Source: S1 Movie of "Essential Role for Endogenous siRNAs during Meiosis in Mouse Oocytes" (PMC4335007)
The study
The authors ask whether the RNA-cutting activity of AGO2, the protein through which endogenous siRNAs cleave their target mRNAs, has a role in mouse oocytes. They use mice carrying a catalytically inactive Ago2 allele (ADH) and a floxed Ago2 allele that can be deleted in oocytes by Zp3-Cre.

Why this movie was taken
It is the comparison (control) genotype, Ago2 fl/ADH without Cre, so the oocyte keeps one functional Ago2 allele beside the inactive one. A full-grown oocyte was injected with cRNAs for AURKA-EGFP (green, labels spindle poles) and histone H2B-mCherry (red, labels chromosomes), held in milrinone, which blocks the start of maturation, then moved to milrinone-free medium and filmed in vitro. Single panel, live confocal; the paper's stills from this series are maximum-intensity projections of z series. Images were taken every 18 min for about 16 h; the printed clock reads hours:minutes, 00:00 to 16:20. No scale bar is given.

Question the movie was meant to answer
How do the chromosomes and the AURKA-labelled structures change in position and arrangement over time in an oocyte of this genotype during maturation?

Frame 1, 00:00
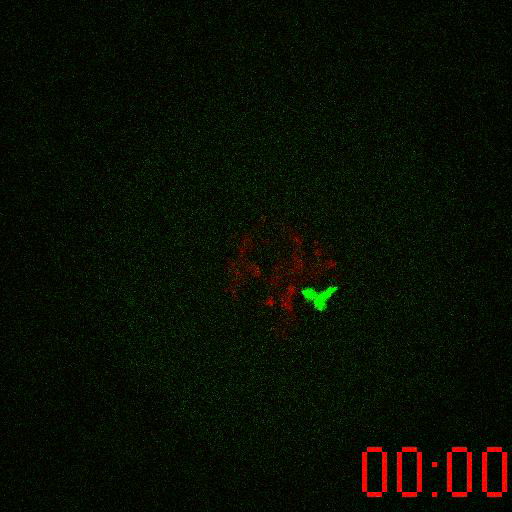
This is a full-grown mouse oocyte, arrested in prophase I and just released from milrinone. Milrinone inhibits the phosphodiesterase PDE3A and so keeps cAMP high and CDK1 off; once it is gone, CDK1 activation should lead to nuclear envelope breakdown, chromosome condensation and assembly of the meiosis I spindle. Mouse oocytes lack centrioles, so in other work the poles are built from many acentriolar microtubule-organizing centres (MTOCs), which AURKA helps to fragment and sort into two groups. The spindle then moves to the cortex, and homologues separate unequally into egg and polar body. This oocyte keeps one catalytically competent Ago2 allele, so it sets the reference for whether loss of siRNA-guided cleavage disturbs those steps.

At present the oocyte is at or very near the start of maturation. H2B marks faint, patchy chromatin spread through a roughly round, nucleus-sized region, with no compact bivalents or plate. AURKA is concentrated in one intense, three-armed body at the edge of that region, probably a large MTOC beginning to stretch along the nuclear surface. No second pole is visible. The envelope itself is unlabelled, so whether it is still intact is inferred from the chromatin's rounded spread, not seen.

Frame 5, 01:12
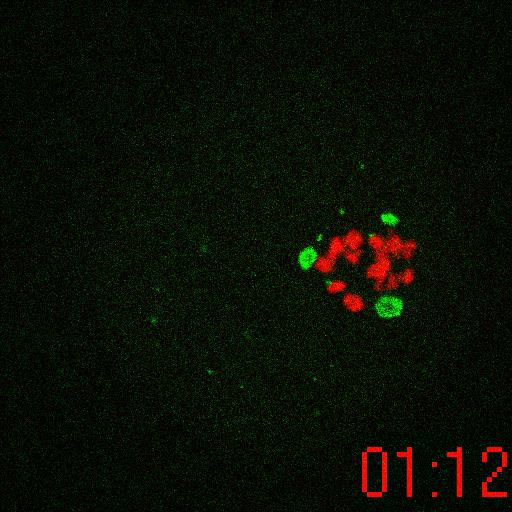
The oocyte has resumed meiosis: its diffuse chromatin has condensed into compact H2B-labelled clumps, probably bivalents singly or in groups, as expected once CDK1 activates condensin. Rising H2B brightness fits this compaction, though continued translation of the injected cRNA could add to it. The nuclear envelope has probably broken down, although no marker shows it directly.

The single AURKA body has been replaced by three large MTOC-like bodies around the chromosomes, plus small foci nearby and in the cytoplasm. Two separate pieces came first, then three, some elongated, before they became rounder with dimmer centres. In other work, dynein stretches MTOCs along the intact envelope and KIF11 helps separate them after breakdown (PMC4501430); here, rounding probably reflects lost tension when the envelope gave way. The chromosomes still lie scattered among several AURKA sites, so neither two poles nor a plate exists.

The chromatin and its MTOCs have also left the oocyte's centre: by 00:54 they lie more than half a radius toward one side. The oocyte's edge, faintly outlined by AURKA-EGFP in the cytoplasm, stays in place, so this is not drift of the whole cell. Either the nucleus moved or the oocyte rolled, bringing an already off-centre nucleus into view. It happened before any spindle existed, so it is not spindle migration.

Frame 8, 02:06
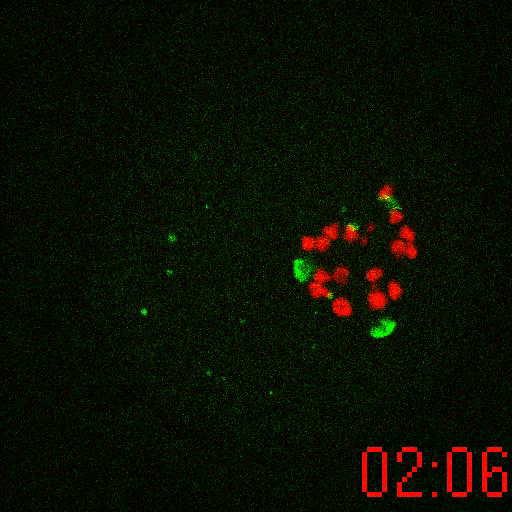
The bivalents are separating from one another and moving outward, as expected when a ball of microtubules grows among them after envelope breakdown. The merged H2B clumps resolve into roughly 18 compact bodies, close to the mouse's 20 bivalents, and leave a sparse centre. In other work, chromosomes ride on the surface of this ball before forming a belt around its equator. Microtubules are unlabelled here, so the ball is inferred, and the projection flattens its depth.

The three large AURKA bodies persist, but two of them move steadily apart, which fits outward pushing by KIF11 on antiparallel microtubules. They lose their rounded form: one becomes a crescent, another fades toward the chromosomes, and the third dims between two bivalents. This probably marks the start of MTOC remodelling or fragmentation, although rotation or depth could contribute. Their spreading with the chromosomes beyond the former nuclear region supports the earlier inference of envelope breakdown. Still, neither two poles nor a plate has formed.

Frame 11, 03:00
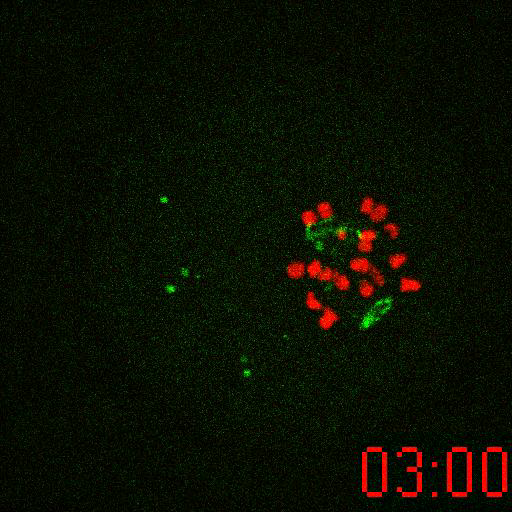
The oocyte is breaking its large MTOCs into smaller pieces, which supports the earlier suggestion of remodelling. The AURKA crescent beside the chromosomes opens by 02:24, then becomes a string of granules reaching inward among the bivalents. The body on the opposite side flattens by 02:24 and becomes a grainy, elongated mesh by 03:00. The weaker third body fades by 02:42, perhaps because it dispersed or joined the neighbouring string. In other work, PLK1 loosens MTOCs, KIF11 pulls them apart and AURKA promotes their fragmentation; many small pieces can then be shared between two poles. The dimmer AURKA signal fits spreading of the same material, although depth may contribute.

Two AURKA territories now dominate on roughly opposite sides, a probable first sign of bipolarity. Several bivalents form a loose row between them, filling the formerly sparse centre, but others lie around or beyond the territories. This is therefore early congression or a changed view of the chromosome ball, not a plate. Cytoplasmic AURKA foci remain separate from the assembling spindle.

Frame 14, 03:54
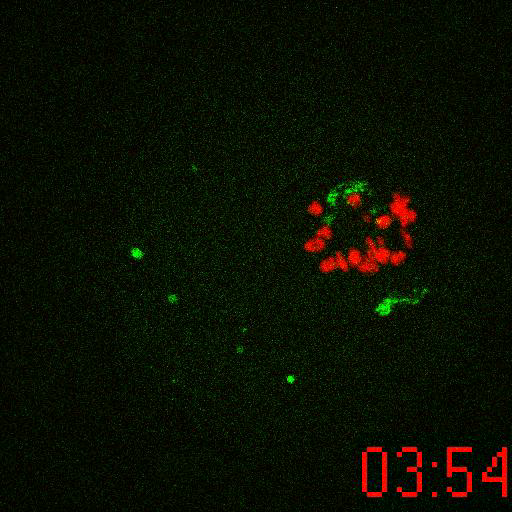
The oocyte is turning its two AURKA territories into opposing spindle poles, and the bivalents are being brought between them, which strengthens the case for bipolarity. The territories move about a quarter farther apart, as expected if KIF11 slides antiparallel microtubules outward. The pole lying apart from the chromosomes spreads into several strands by 03:36, then draws much of its AURKA into a bright knot with a trailing arm, probably as dynein and NUMA gather MTOC fragments. The other pole remains a granular arc capping the chromosomes.

The bivalents beside the first pole have left it by 03:36, and several bivalents then appear elongated, roughly along the pole-to-pole direction, suggesting pulling on their kinetochores. By 03:54 the bivalents outline an open ring, probably a prometaphase belt seen obliquely. Some still lie close to the arc, so this is not a metaphase plate; tilt could also exaggerate the asymmetry. Cytoplasmic AURKA foci shift position, but none visibly joins a pole.

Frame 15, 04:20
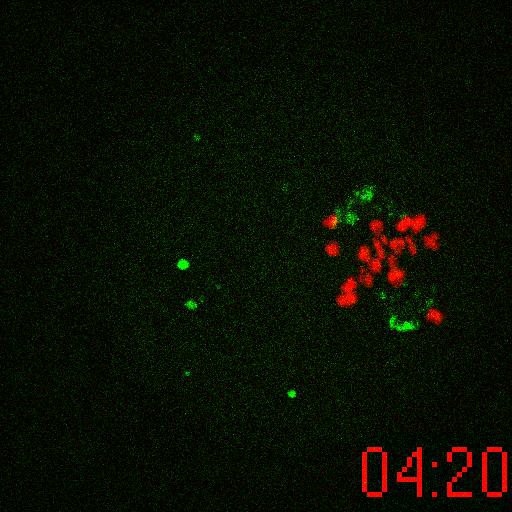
The oocyte is drawing its bivalents into the space between the two poles, so the open ring is giving way to a loose, oblique band across the pole-to-pole axis. Several central bivalents are thin and elongated roughly along that axis, as expected if the kinetochores of paired homologues are being pulled toward opposite poles while chiasmata hold them together. Congression is incomplete: one bivalent touches the AURKA of the granular pole and another now lies beside the opposite pole. These may be attached to one pole only, though rotation or depth could have revealed the second.

The knot with its trailing arm is now a short cup facing the chromosomes, with faint AURKA granules between it and them, while the other pole remains a chain with two main clusters. The poles barely separate further, so remodelling and chromosome sorting now dominate over elongation.

Poles and chromosomes shift together by about a seventh of the oocyte's radius, toward the nearer cortex. The oocyte's faint outline does not shift with them, so this is not drift. Cytoplasmic AURKA foci move the same way by differing amounts, one of them closing on the spindle, so rolling or cytoplasmic flow could explain it as well as spindle movement.

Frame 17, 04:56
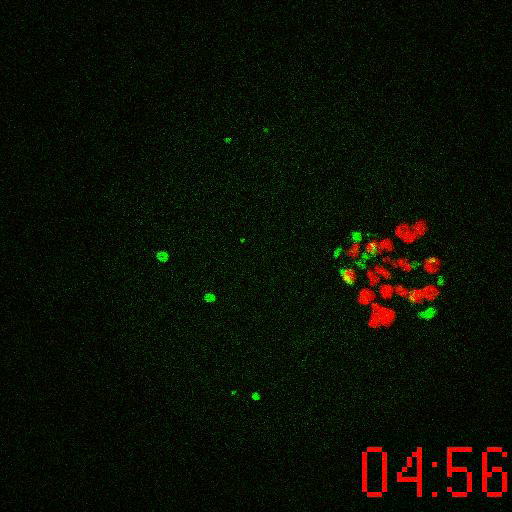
The oocyte is still sorting its bivalents between two poles, and the whole spindle is turning. The line joining the AURKA poles swings by roughly 35 degrees, and the outer chromosome groups turn the same way, so poles and chromosomes behave as one linked body. The poles look about a quarter closer together. Because this accompanies the turn, tilt into depth is likelier than collapse, though true shortening remains possible.

The cup-shaped pole has condensed into a compact AURKA body by 04:38, with a smaller granule beside it, probably through dynein- and NUMA-driven clustering. The other pole instead resolves into several clumps, so MTOC gathering there lags. The outlying bivalent beside the compact pole is no longer isolated at 04:56 and has probably joined its neighbours. Slender bivalents still lie roughly along the pole axis, consistent with kinetochore tension, but others overlap AURKA near the clumped pole. The band seen earlier has not tightened, so this remains prometaphase.

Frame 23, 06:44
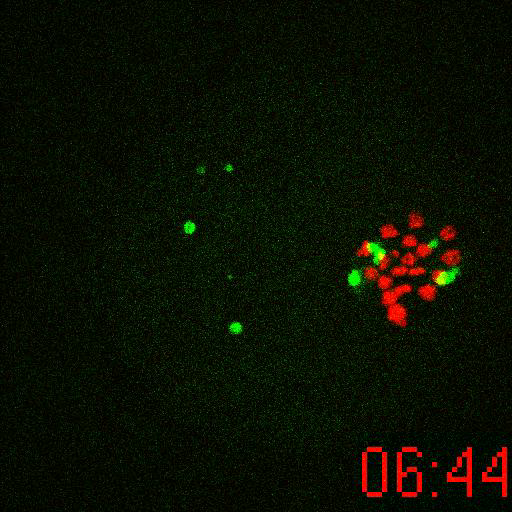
The oocyte is now consolidating the pole that lagged earlier, gathering its scattered AURKA fragments into larger bodies. The granules first line up by 05:32 as two short rows, an outer one of three pieces and an inner string. Two outer pieces then meet between 06:08 and 06:26, and the third joins the inner body by 06:44, leaving two main clusters. Dynein and NUMA, which cluster MTOCs in other work, probably drive this, although overlap in projection could mimic some fusion. The opposite pole also becomes a larger, elongated body with one smaller focus beside it.

Chromosome alignment has not kept pace. Around 05:32 the bivalents clear the clumped pole, but by 05:50 some overlap it again, so either alignment is unstable or the spindle is tilting. The bivalents are now well separated, with a few slender central ones lying along the pole axis, consistent with kinetochore tension. This remains prometaphase, or a belt seen obliquely.

The pole axis keeps turning in the same direction, by about another 25 degrees, and now points from the cell centre toward the nearest cortex, with the consolidated opposite pole on the cortical side. The farthest clump of bivalents barely turns, so regrouping of AURKA within the poles explains part of this. The poles do not regain their 04:20 spacing, so a lasting tilt and real shortening remain equally open.

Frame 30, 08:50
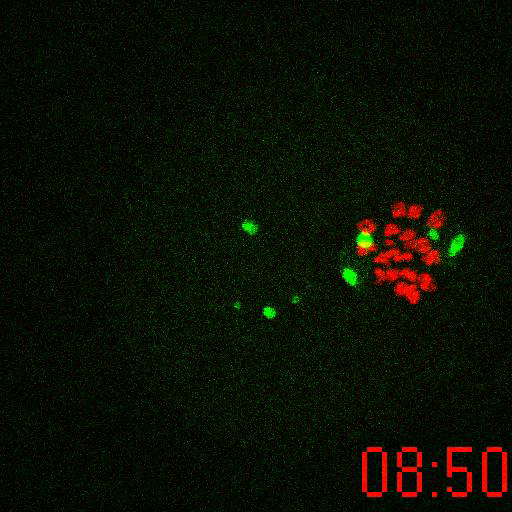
The oocyte keeps its bivalents in prolonged prometaphase while its poles become more compact. The pole with two main clusters does not finish merging: both AURKA bodies round up but stay as far apart, so MTOC gathering there has stalled short of one focus. At the opposite pole, the main body moves clear of the bivalents by 07:20, while its small companion stays among them.

Central bivalents now lie in short rows, many stretched along the pole axis, which suggests more homologue pairs are under tension from both poles. The chromosome mass is slightly tighter but still spans most of the pole-to-pole space, and some bivalents flank the inner AURKA body, so no plate has formed. The poles end about a fifth farther apart, but the spacing dips at 07:56, so tilt may explain much of this.

Two cytoplasmic foci approach and by 08:50 appear as one irregular body, probably fused MTOCs. A small focus nears the two-cluster pole at 08:32 without visibly joining it.

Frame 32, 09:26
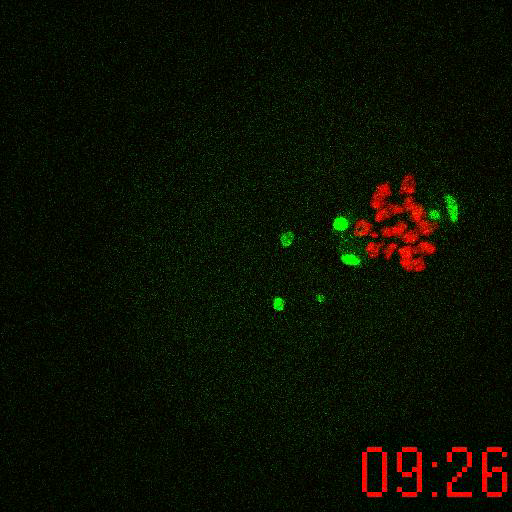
The oocyte has cleared its bivalents out of the two-cluster pole, making the spindle more clearly bipolar, but it has not held them in a plate. By 09:08 both AURKA bodies lie outside the chromosomes, and the bivalents form a band roughly a fifth narrower. By 09:26 the band is loose again, and the opposite pole's small AURKA companion touches its edge. Pole spacing also peaks at 09:08 and then falls partway back, so tilt may account for some of this.

The spindle lies well off-centre: its unpaired pole sits about nine-tenths of the way from the oocyte's centre to its faint outline, and the pole axis points almost straight at the nearby cortex. This pole-first position suits an unequal division, though depth is not measured.

The two AURKA bodies remain separate, with faint signal between them, probably on pole microtubules. They now sit side by side, so the earlier "inner" position was at least partly due to viewing angle. A ring-like bivalent beside this pole is consistent with homologues joined by two chiasmata.

One large cytoplasmic AURKA focus halves its distance to the pole, while another keeps its spacing. This selective approach suggests capture by microtubules, perhaps with dynein, but neither focus has joined.

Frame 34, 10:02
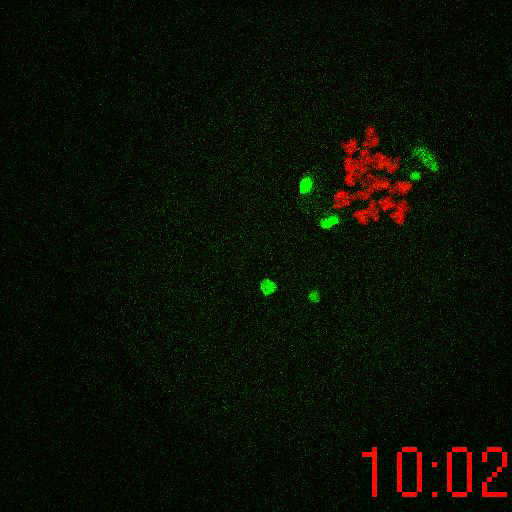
The oocyte's spindle has moved about half a spindle length, leaving the cytoplasmic AURKA foci behind. The oocyte's faint outline stays in place, so drift of the cell is excluded. The spindle keeps a constant distance from the cell centre, nearly six-tenths of the radius, and slides sideways below the cortex while its axis turns by only a few degrees. Rolling in the plane of view would have turned the axis by about 25 degrees, so it fits poorly; this is the best hint so far of spindle relocation along the cortex. Rolling about a tilted axis could still mimic it.

At 09:44 the poles look farthest apart, the bivalents form their narrowest band and the unpaired pole's main AURKA body thins to a bar; by 10:02 all three partly reverse. Such coupled changes suggest a flat, broad pole seen edge-on and then tilted. The loosening at 09:26 was therefore probably partly a viewing effect. Still, no tight plate has formed.

The focus that had approached the pole did not join it, weakening the capture idea. It probably fused with another focus into one larger body by 09:44.

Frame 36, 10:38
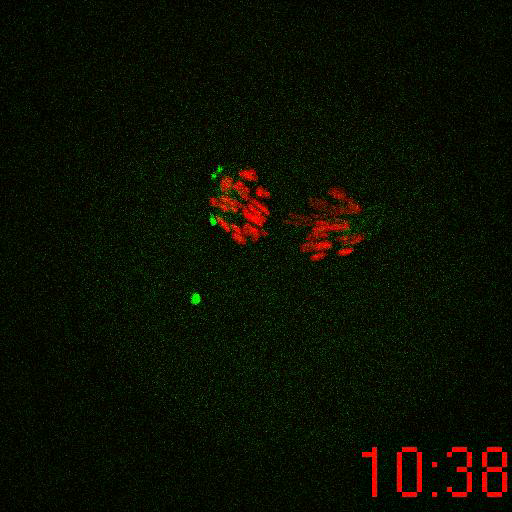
The oocyte has entered anaphase I. Between 10:20 and 10:38, one H2B-labelled band becomes two sets of chromosomes, with slender bodies mostly aligned along the separation axis. APC/C has probably freed separase to cleave arm cohesin, so kinetochore pulling can part homologues while sister centromeres stay joined. Faint, thin chromatin trails from one set into the gap, perhaps a late-resolving homologue or a stretched arm. The oocyte never showed a tight plate, so the band I called prometaphase was probably already a broad metaphase plate seen obliquely.

AURKA collapses at its focal sites over the same step: one pole keeps only small specks, the other a faint mesh, and the cytoplasmic focus shrinks too. The faint diffuse signal in the cytoplasm hardly changes, so AURKA leaving the MTOCs as they disassemble fits better than degradation of most of the protein, which APC/C-CDH1 drives in other cells. Depth may add to the loss, and autofluorescence could hide a small fall in the diffuse pool.

The spindle jumps by about 40% of the oocyte's radius toward the middle of the view, and the remaining focus moves a similar distance in much the same direction. The faint outline shifts much less, so rolling of the oocyte is likelier than drift. Both sets still lie well inside that outline, with no sign yet of a polar body.

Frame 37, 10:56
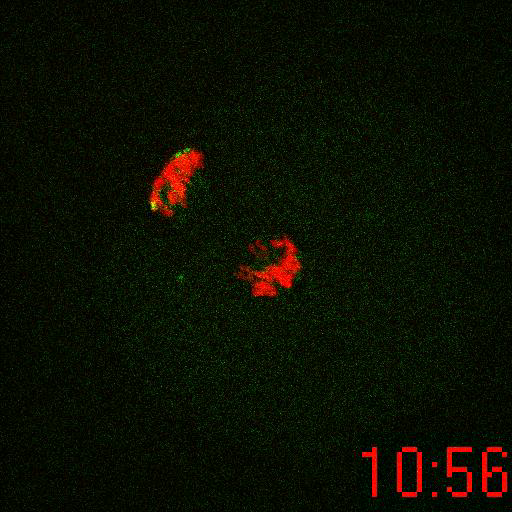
The oocyte has carried the two chromosome sets into late anaphase I and is driving one of them to its cortex. The distance between the sets grows by nearly half in 18 minutes, as expected when antiparallel microtubules slide and the central spindle lengthens (anaphase B), although tilt could add to the apparent gain. The leading set moves from about four-tenths to three-quarters of the way to the oocyte's faint outline, while the trailing set comes to lie near the cell centre. The whole anaphase spindle has therefore shifted outward as well as lengthened. In other mouse oocytes, CDK1 inactivation triggers actin-driven migration of the spindle into the cortex after anaphase has begun (PMC6168559), which could explain this.

The separate slender chromosomes have packed together: the leading set is a curved bar across the separation axis, the other an open crescent. The fainter trailing chromatin has stayed with the crescent set and does not bridge the gap, so it resembles a lagging arm more than unresolved homologues.

Focal AURKA falls further: a few granules remain on the bar's outer face, the opposite mesh is barely detectable, and the cytoplasmic focus is a speck. The axis also turns about 30 degrees, until it points almost straight at the nearby cortex. The focus does not follow this turn or the outward shift, so spindle movement fits better than rolling of the oocyte.

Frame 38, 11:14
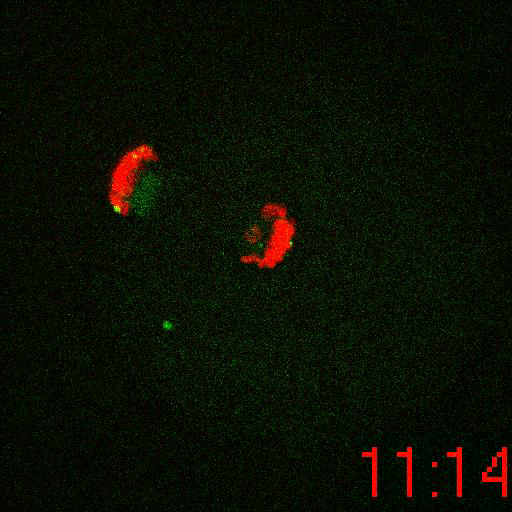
The oocyte is finishing anaphase I by pushing one chromosome set out in a cortical protrusion, the start of first polar body extrusion. The leading set now lies on the circle of the oocyte's faint outline, with its outer edge beyond it, and the outline bulges around it. The other set stays deep in the cell. Their separation grows by roughly another 20%, less than in the previous interval, so spindle elongation is probably slowing toward telophase, although tilt affects both values. In other mouse oocytes the cortex also protrudes only after anaphase has started (PMC6168559). Whether the furrow has closed cannot be seen.

Each set packs into a smooth arc. The arcs' concave sides face each other, as expected if chromosomes near the spindle axis lead and those at its rim trail. A small, faint H2B-labelled ring with some AURKA-EGFP lies inside the retained arc. It is probably a chromosome of that set lying at another depth; no chromatin bridge is visible.

AURKA now forms a diffuse patch on the inner side of the leading set, while specks persist along the arcs' outer sides. In other cells some AURKA moves to central-spindle microtubules in anaphase; here the patch is one-sided and lies within the bulge, so it more probably marks cytoplasm of the forming polar body. A cytoplasmic focus is visible again, so depth probably contributed to its dimming.

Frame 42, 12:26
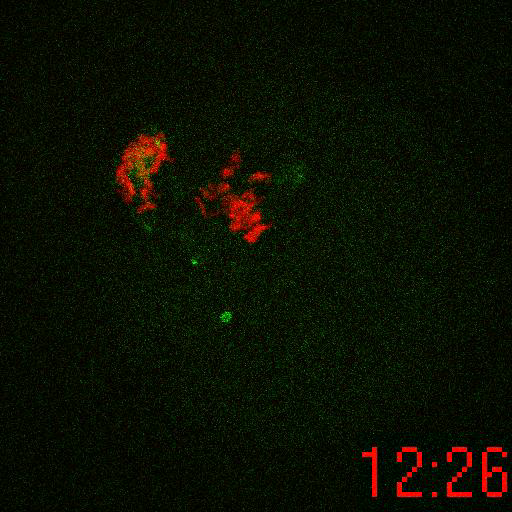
The oocyte has left anaphase I and gone straight into meiosis II, treating its two chromosome sets differently. The retained set loosens by 11:50 and scatters into separate condensed chromosomes by 12:08, several of them faint and probably at other depths. By 12:26 they have gathered into a loose band, with a faint AURKA patch on one side and a small focus roughly opposite. This is probably prometaphase II, with a new spindle forming as CDK1 activity rises again; the set does not decondense into an interphase nucleus.

The other set stays clustered as a mottled horseshoe around weak AURKA signal. It remains at the very edge of the oocyte's faint outline, reaching past the circle that fits the rest of the cell, as expected of first polar body chromatin. Closure of the furrow is not visible.

The sets end about a third closer together, mostly because the retained chromosomes move back out toward the cortex below the polar body. This fits loss of the anaphase spindle, although rotation could contribute. The cytoplasmic AURKA focus repeatedly vanishes and returns, so its dimming at anaphase was probably mostly depth.

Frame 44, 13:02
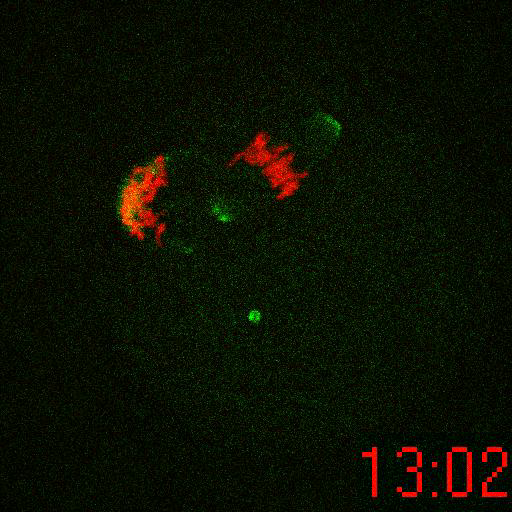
The oocyte has built a bipolar meiosis II spindle and is lining up its retained chromosomes across it, probably entering metaphase II. By 13:02 the H2B-labelled chromosomes have packed into a band roughly perpendicular to, and near the middle of, the line between two brightened AURKA sites. One is a broad arc, the other a two-lobed patch, as expected of acentriolar poles made of several MTOCs. A long chromosome projection toward the patch at 12:44 is much shorter by 13:02, probably late congression. The plate is still ragged.

The patch emerges beside the small focus I placed opposite at 12:26, while a focus persists nearer the polar body, so that focus was probably not the pole.

The other chromosome set congresses to no plate and has AURKA along its outer side. From 12:44 a thin AURKA arc curves away from one end of this set toward the oocyte. Together with the chromatin and the nearby focus it traces a rounded outline about a quarter as wide as the oocyte, the size expected of a first polar body, probably marking its margin. The two sets lie about a third farther apart because the new spindle moves outward, away from the cell centre.

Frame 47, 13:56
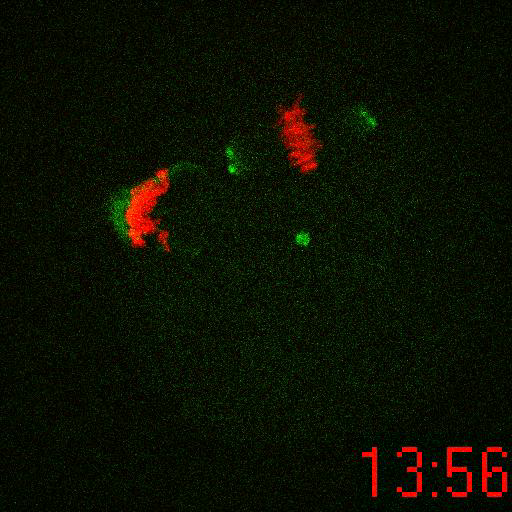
The oocyte has reached metaphase II: its retained chromosomes now form a compact, straight plate midway between two AURKA poles. The chromosome projection seen at 13:02 is gone by 13:20, supporting late congression, and the plate then tightens. Pole spacing barely changes, so the spindle is holding its length while its poles condense; one resolves into a pair of clear AURKA foci and the other's arc shortens. In mammalian oocytes, EMI2 inhibits APC/C and holds this state until fertilization (PMC4602232).

The spindle also turns by about 20 degrees in two steps, by 13:20 and after 13:38, and the plate moves from about half to two-thirds of the way out to the oocyte's faint outline. The spindle thus settles nearer the cortex, with its axis closer to parallel with it. The cytoplasmic focus moves similarly in the same steps, but the outline and the polar body chromatin stay nearly in place. Cytoplasmic flow is therefore likelier than rolling of the whole oocyte.

The polar body chromatin packs more densely. Diffuse AURKA widens on its outer side, probably in polar body cytoplasm, and the thin AURKA arc from its edge persists, either as residual microtubules or along the polar body's margin.

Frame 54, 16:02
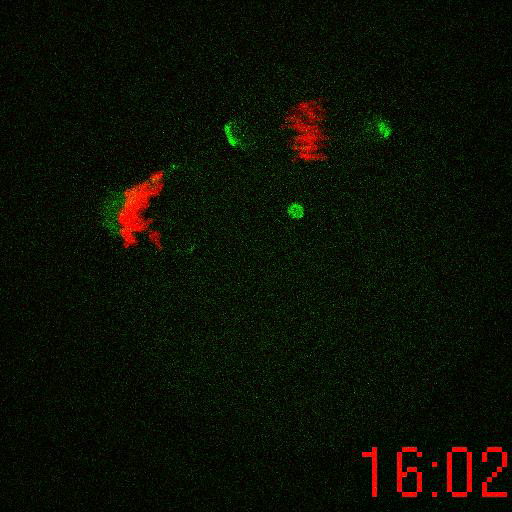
The oocyte is holding at metaphase II, as expected of arrest while it awaits fertilization: one H2B plate stays midway between two AURKA poles for two hours and no sister chromatids separate. The retained AGO2-competent allele therefore accompanies a complete meiosis I and a stable second spindle.

The spindle turns by roughly 20 degrees between 14:14 and 15:08, then keeps that orientation, and its poles settle slightly farther apart, perhaps partly through lost tilt. The turn leaves it within about 10 degrees of parallel to the nearby cortex, the usual resting position in mouse eggs. The polar body chromatin does not turn, the oocyte's outline stays in place and the cytoplasmic AURKA focus only wanders, so this time spindle rotation fits better than rolling of the whole oocyte; cortical actin may guide it. The pole nearer the polar body merges its paired foci into a brighter, continuous arc by 15:44, probably through further MTOC clustering.

The cytoplasmic focus becomes clearly ring-like, suggesting AURKA coats a shell around an MTOC core. Chromatin in the polar body stays clumped while the diffuse AURKA beside it fades, perhaps through degradation.

